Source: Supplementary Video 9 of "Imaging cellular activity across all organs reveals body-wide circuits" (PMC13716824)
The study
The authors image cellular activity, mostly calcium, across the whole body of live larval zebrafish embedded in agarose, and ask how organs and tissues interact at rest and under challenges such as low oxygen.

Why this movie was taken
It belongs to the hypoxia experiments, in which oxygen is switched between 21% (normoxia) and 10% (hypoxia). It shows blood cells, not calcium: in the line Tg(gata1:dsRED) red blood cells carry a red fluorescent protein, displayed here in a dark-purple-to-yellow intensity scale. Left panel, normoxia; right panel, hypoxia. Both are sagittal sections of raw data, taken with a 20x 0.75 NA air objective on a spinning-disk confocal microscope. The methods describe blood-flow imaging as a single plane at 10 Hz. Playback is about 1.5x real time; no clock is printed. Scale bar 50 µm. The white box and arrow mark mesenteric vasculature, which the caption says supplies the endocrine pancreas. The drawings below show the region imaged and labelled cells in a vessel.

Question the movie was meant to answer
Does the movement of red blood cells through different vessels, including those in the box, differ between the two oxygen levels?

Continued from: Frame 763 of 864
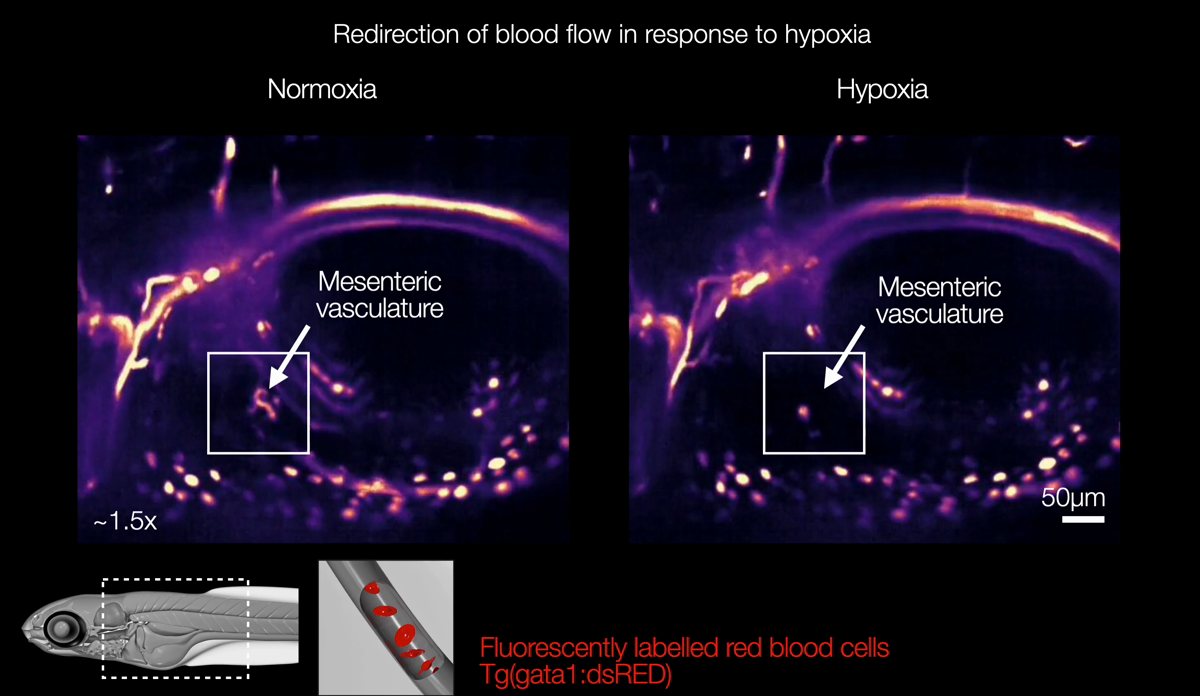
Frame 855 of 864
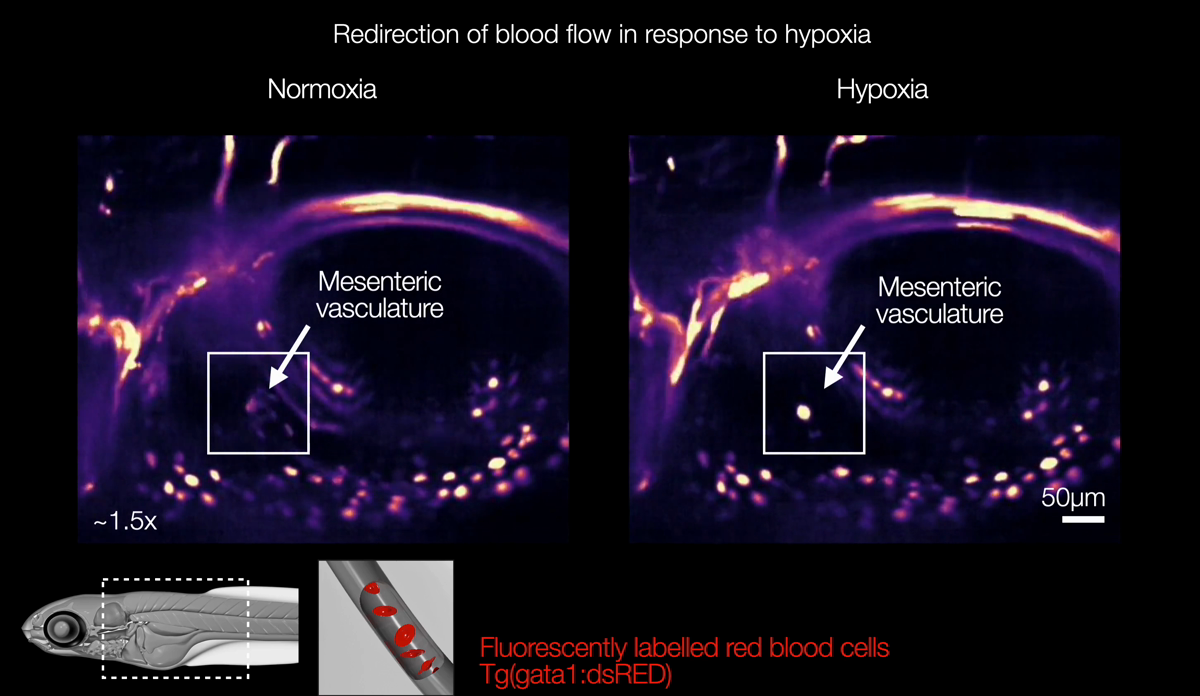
The larva's mesenteric bed keeps replacing its red cells in normoxia, whereas in hypoxia cells queue and barely move, over about 2.3 s, probably several heartbeats. In normoxia, curved streaks, compact cells and straight-vessel streaks follow one another, with the loop near-empty only for single exposures and no pattern lasting from one exposure to the next.

In hypoxia the dim cell stays for a further 1.2 s or so, about 2 s in all. New cells then appear just dorsal to the box, at its dorsal edge, and finally in the loop, confirming dorsal inflow. The new bright cell stops beside the halted one and creeps about 8 µm onto its position over the last second, after which the two can no longer be told apart. A nearly arrested cell with another arriving behind it best explains this, fitting weak driving pressure or a blockage at that bend.

Early on, the hypoxic gut shifts by about 9 µm and carries the halted cell partly with it, as expected if the cell is held in its vessel. At the same moment the axial band breaks into separate, sharp cells before streaking again, as it had more briefly before. My "packed" axial vessels were therefore partly motion-blurred cells. Because this slowing accompanies visceral movement, a twitch or a brief cardiac pause is likelier than ordinary diastole, and it is too short to explain the long stall.

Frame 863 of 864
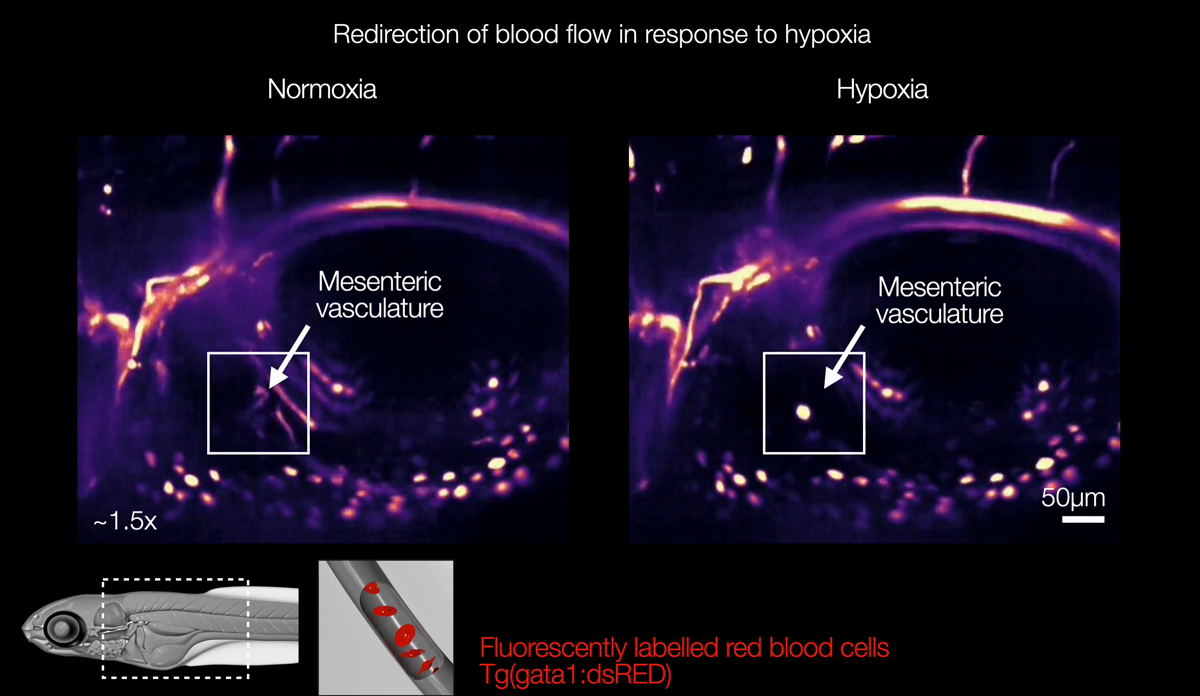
The larva's heart sends a full pulse through the normoxic mesenteric bed in about 0.2 s, while in hypoxia a cell sits still as blood moves around it. In normoxia, faint cells give way to bright streaks in the tortuous and straight vessels within the same exposure, with a weak trail entering from the dorsal side. Both then dim as a thinner streak reaches toward the box's ventral corner. This shared surge, like earlier ones, supports parallel branches fed by one dorsal inflow, which may fill together or staggered.

In hypoxia the bright cell holds its position while axial cells merge into a long streak and intersegmental vessels fill. Diastole or a slow heartbeat alone would not explain a cell halted while trunk blood moves, so low local driving pressure, perhaps from upstream constriction, fits better; a cell stuck to the wall remains possible. Overall, the movie supports a partial loss of mesenteric flow, with fewer arrivals and repeated stalls, but not where that blood goes instead.

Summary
The larva's heart drives red cells through the axial vessels, and visceral branches share the output with intersegmental trunk vessels. In the boxed mesenteric bed, cells enter from the dorsal side, and a tortuous and a straight vessel fill together or staggered, probably as parallel branches. The movie holds one image until about frame 273; frames 275–863 then cover about 14.8 s of real time, estimated from 10 Hz imaging.

In normoxia, deliveries recur throughout, with near-empty gaps of no more than about 0.2 s: curved streaks surge through the loop, then cells compact as they slow. In hypoxia, cells arrive in bursts over frames 293–437 (about 0.5–4 s) and become rare over 441–640 (about 4–9 s). From 645 onward few enter and those that do halt in the loop: about 0.3 s, 0.8 s and 2 s for separate stalls, and a last cell creeps about 8 µm in the final second. Axial, anterior and intersegmental vessels keep carrying blood in hypoxia, so pumping continues. Upstream arteriolar constriction would explain fewer arrivals and weak driving pressure, but vessel walls are unlabelled and heart rate could not be read reliably at this frame rate.

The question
Yes for the boxed vessels, in this one recording. The tortuous vessel holds cells in 127 of 147 normoxic exposures and 81 hypoxic ones, and the hypoxic count is inflated by stalled cells: when the loop is occupied in two successive exposures, the pattern is nearly identical in none of 111 normoxic pairs but in 40 of 64 hypoxic pairs. The straight vessel carries a streak in 49 normoxic exposures and 8 hypoxic ones, and the ventral vessel near the box fills in 60 against 21. Frames 473–557 show sparse arrival best, and 697–725 and 737–863 show halted cells. Frames 341 and 461 show that long streaks still occur in hypoxia, so the loss is partial. Intersegmental vessels show no clear gain (cells in 107 normoxic and 104 hypoxic exposures), so the title's "redirection" is not demonstrated here. Fixed spots are of similar size in both panels, arguing against a focus change. This is probably one larva in one plane over seconds, so generality and reversibility remain open.

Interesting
1. In hypoxia mesenteric cells repeatedly stop at the same two bends of the loop and then move about 20–25 µm within 0.1 s, while trunk blood keeps moving. This could mean low local driving pressure, a narrowed segment, or adhesion to the wall. Confidence is high that cells stall, low on why. Faster imaging with labelled endothelium and mural cells, plus a plasma tracer, would separate these.

2. Hypoxic supply changes during the recording, from bursts to rare arrivals to stalls. Fluctuating or increasing arteriolar tone could cause this, as could uneven cell splitting at branches. Confidence in the pattern is moderate, in tone low. Minutes-long recordings with vessel diameter, calcium in mural cells and vasoconstrictor blockers would test it.

3. The hypoxic axial band breaks into separate pieces or cells around frames 441, 505 and 777, each within about 0.1 s of a gut shift, from a few up to about 9 µm. Aortic blood therefore slows briefly, perhaps with a twitch, gut contraction or cardiac pause. Confidence is moderate that they coincide, low on cause. Simultaneous imaging of heart, gut and trunk muscle would show which comes first.

